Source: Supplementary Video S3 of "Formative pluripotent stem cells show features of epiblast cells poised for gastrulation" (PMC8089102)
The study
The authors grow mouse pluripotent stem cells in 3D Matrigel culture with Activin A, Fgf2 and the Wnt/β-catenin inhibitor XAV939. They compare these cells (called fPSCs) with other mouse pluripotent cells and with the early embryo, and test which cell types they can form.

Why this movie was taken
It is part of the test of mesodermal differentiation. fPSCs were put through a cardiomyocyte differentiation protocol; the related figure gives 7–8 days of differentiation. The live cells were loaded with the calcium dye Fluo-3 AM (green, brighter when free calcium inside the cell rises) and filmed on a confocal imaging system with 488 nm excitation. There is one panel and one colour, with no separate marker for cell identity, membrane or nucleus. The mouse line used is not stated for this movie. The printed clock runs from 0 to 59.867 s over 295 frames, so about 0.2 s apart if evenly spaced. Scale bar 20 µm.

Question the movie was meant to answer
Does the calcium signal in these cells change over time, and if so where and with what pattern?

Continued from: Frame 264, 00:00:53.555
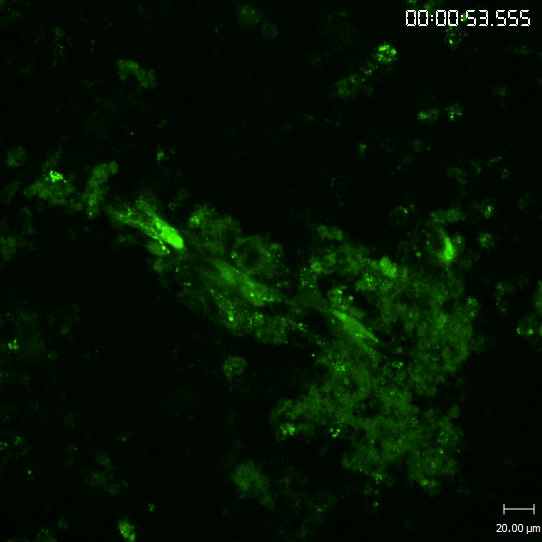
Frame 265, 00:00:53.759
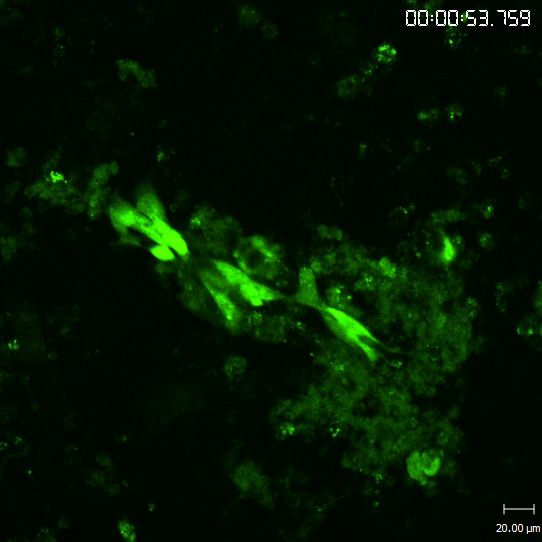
The coupled cells end their rest with another network-wide beat, as calcium floods the spindle, flank, mid-arm and elongated cells within about 0.2 s. The ring-shaped, wedge-shaped and far-edge cells join from rest, again less strongly. This flood comes about 2.65 s after the last one seen, within the usual range.

The mid-arm and elongated cells, which glowed faintly one frame earlier, now surge. That fits a slow pre-beat rise reaching threshold and triggering regenerative release, though the last part of the glow could be the upstroke itself. These cells have often led, so the pacemaker may lie among them, but heavier dye loading could also reveal their rise first.

The filled elongated cell shows a thin process extending into the mass, the kind of link that could help reach the far-edge cell, though no continuous connection is visible. The spindle cell's end advances a few micrometres, again consistent with contraction. The crescent-shaped cell, already rising one frame earlier, peaks with the arm, so its flash again accompanies the beat with only a short lead.

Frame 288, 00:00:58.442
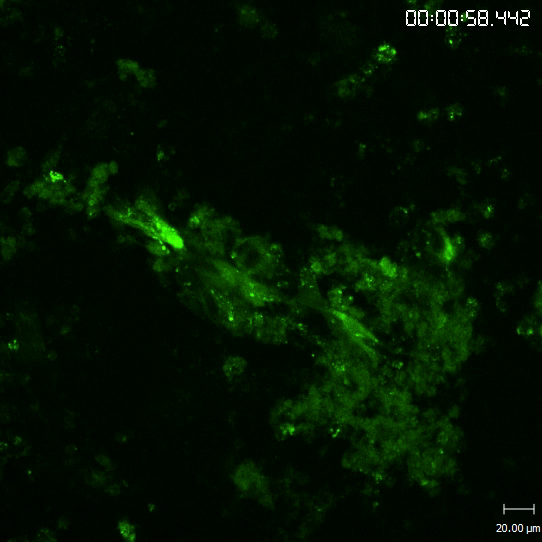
The coupled cells clear their beat within about 0.8 s, fire another soon afterward, and then rest again. At 54.574 and 55.389 s the arm is near resting calcium, apart from the spindle cell's slow tail. The network then floods at about 55.6–55.8 s, with the ring-shaped and far-edge cells joining, a short cycle of about 1.85 s. By 56.203 s the spindle and flank cells are still full while the mid-arm and ring-shaped cells are partly raised and the far-edge cell has nearly cleared, the usual clearance order.

Mid-arm calcium shows no clear climb at 55.389 s, shortly before that beat, and the elongated cell rises only slightly, so an early beat may need little or no slow creep, perhaps because something else triggers it. A faint glow is present in both at 58.442 s, too weak to call an onset. By then the spindle cell's end has retracted again, consistent with relaxation.

The crescent-shaped cell flashes near 55.2 s and then with the beat, and again at about 57.4 s while the arm rests, so its pairing with the network continues even through a short cycle.

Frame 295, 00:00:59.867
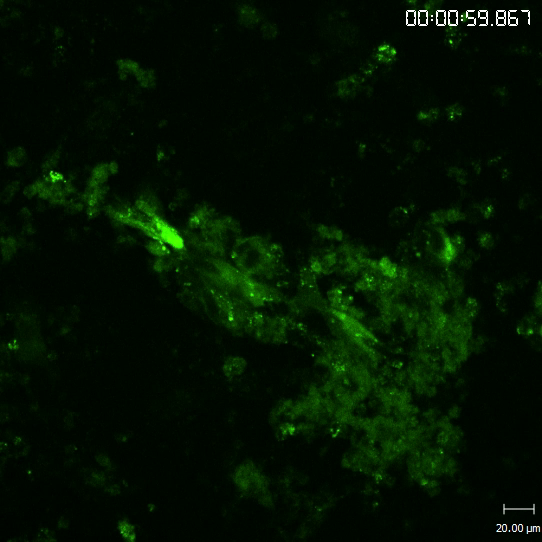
The coupled cells fire and clear one last network beat, with some followers peaking measurably late. The mid-arm and elongated cells go from a faint glow to flooded with calcium by 58.646 s, together with the spindle and flank cells. The ring-shaped and far-edge cells rise only partly then and peak at 58.849 s, when the elongated cell is already dimming. The ring-shaped cell borders mid-arm and the far-edge cell is probably scanned last, so their lag is unlikely to be a scan artefact; delayed recruitment or slower store release fits. The wedge-shaped cell peaks with mid-arm here, so it is not always a late follower.

By 59.460 s most cells are near baseline and the spindle cell settles last, probably as SERCA and the exchanger restore resting calcium. This flood comes about 3.05 s after the last. The crescent-shaped cell flashes with it, so all 23 beats of the minute had such a flash beside them. Over the minute, a minority network beats spontaneously but irregularly, as immature cardiomyocytes would, while most of the mass stays quiet; without a cardiac marker, identity remains inferred.

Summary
After the cardiomyocyte protocol, a minority of fPSC descendants repeatedly fill with and clear cytosolic calcium, without any visible stimulus. At 0 s most cells rest, with only the spindle cell bright. The network then beats 23 times in the minute, from about 1.0 s to 58.7 s, and each beat joins tip, mid-arm, ring-shaped, wedge-shaped and far-edge cells, going from rest or a partial rise to a flood within about 0.2 s. Mid-arm cells and the elongated cell entering the mass usually lead; the outer tip, ring-shaped and far-edge cells tend to follow. Cycles average about 2.6 s but range from about 1.4 to 3.3 s, and once, near 29.5 s, the elongated and far-edge cells release again about 0.6 s after a beat. Most cells lose three quarters of their rise within about 0.6 s, the spindle cell in about 1 s. In cardiomyocytes generally, action potentials trigger store release, and SERCA and the sodium–calcium exchanger restore rest. That cycle, coupled by gap junctions, probably operates here. Tissue flanking the arm is drawn toward it by about 1 µm at beats while isolated bodies stay still, which supports contraction.

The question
The movie clearly answers that the calcium signal changes over time: it rises and falls repeatedly, spontaneously and irregularly. The changes are concentrated in the arm, the elongated cell entering the mass and a few outlying followers, including one at the mass's far edge. Rest at 0, 31.766 and 59.867 s contrasts with network-wide floods at 18.123 and 43.171 s, which recruit the same cells at similar strength. A crescent-shaped cell at the mass's upper edge flashes 46 times, once beside every beat and usually once between beats. Most of the mass stays quiet. The movie only partly supports cardiomyocyte identity: rhythm, synchrony and movement fit, but there is no cardiac marker, voltage recording or undifferentiated control.

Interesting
1. The far-edge cell beats with the network although roughly 60 µm of apparently silent tissue separates it from the nearest clear responder. Hidden cells or thin processes may carry the signal. The shared timing is well supported; the route is a guess. Volumetric imaging with connexin-43 staining, then gap-junction block, would test it.

2. The crescent-shaped cell flashes about twice per network beat, leading many of the beats that end long rests and joining or following most early ones. It could be a faster pacemaker whose signal only sometimes gets through, or a cell reset by the network; a changing interplay of this kind, as well as variable store refilling, could explain the roughly twofold range of cycle lengths. The pairing is well supported; its direction is not. Faster voltage imaging, ablating that cell, and blocking HCN channels or ryanodine receptors separately would help.

3. The spindle cell has a high resting signal, clears last, and its resting level creeps up over the minute while the silent mass slowly dims. It may have less SERCA or exchanger activity and be accumulating calcium, or simply hold more dye, which would also buffer calcium. The slow decay is well supported; its cause is not. Ratiometric imaging, lower dye loading, and caffeine with SERCA or exchanger inhibition would separate these.

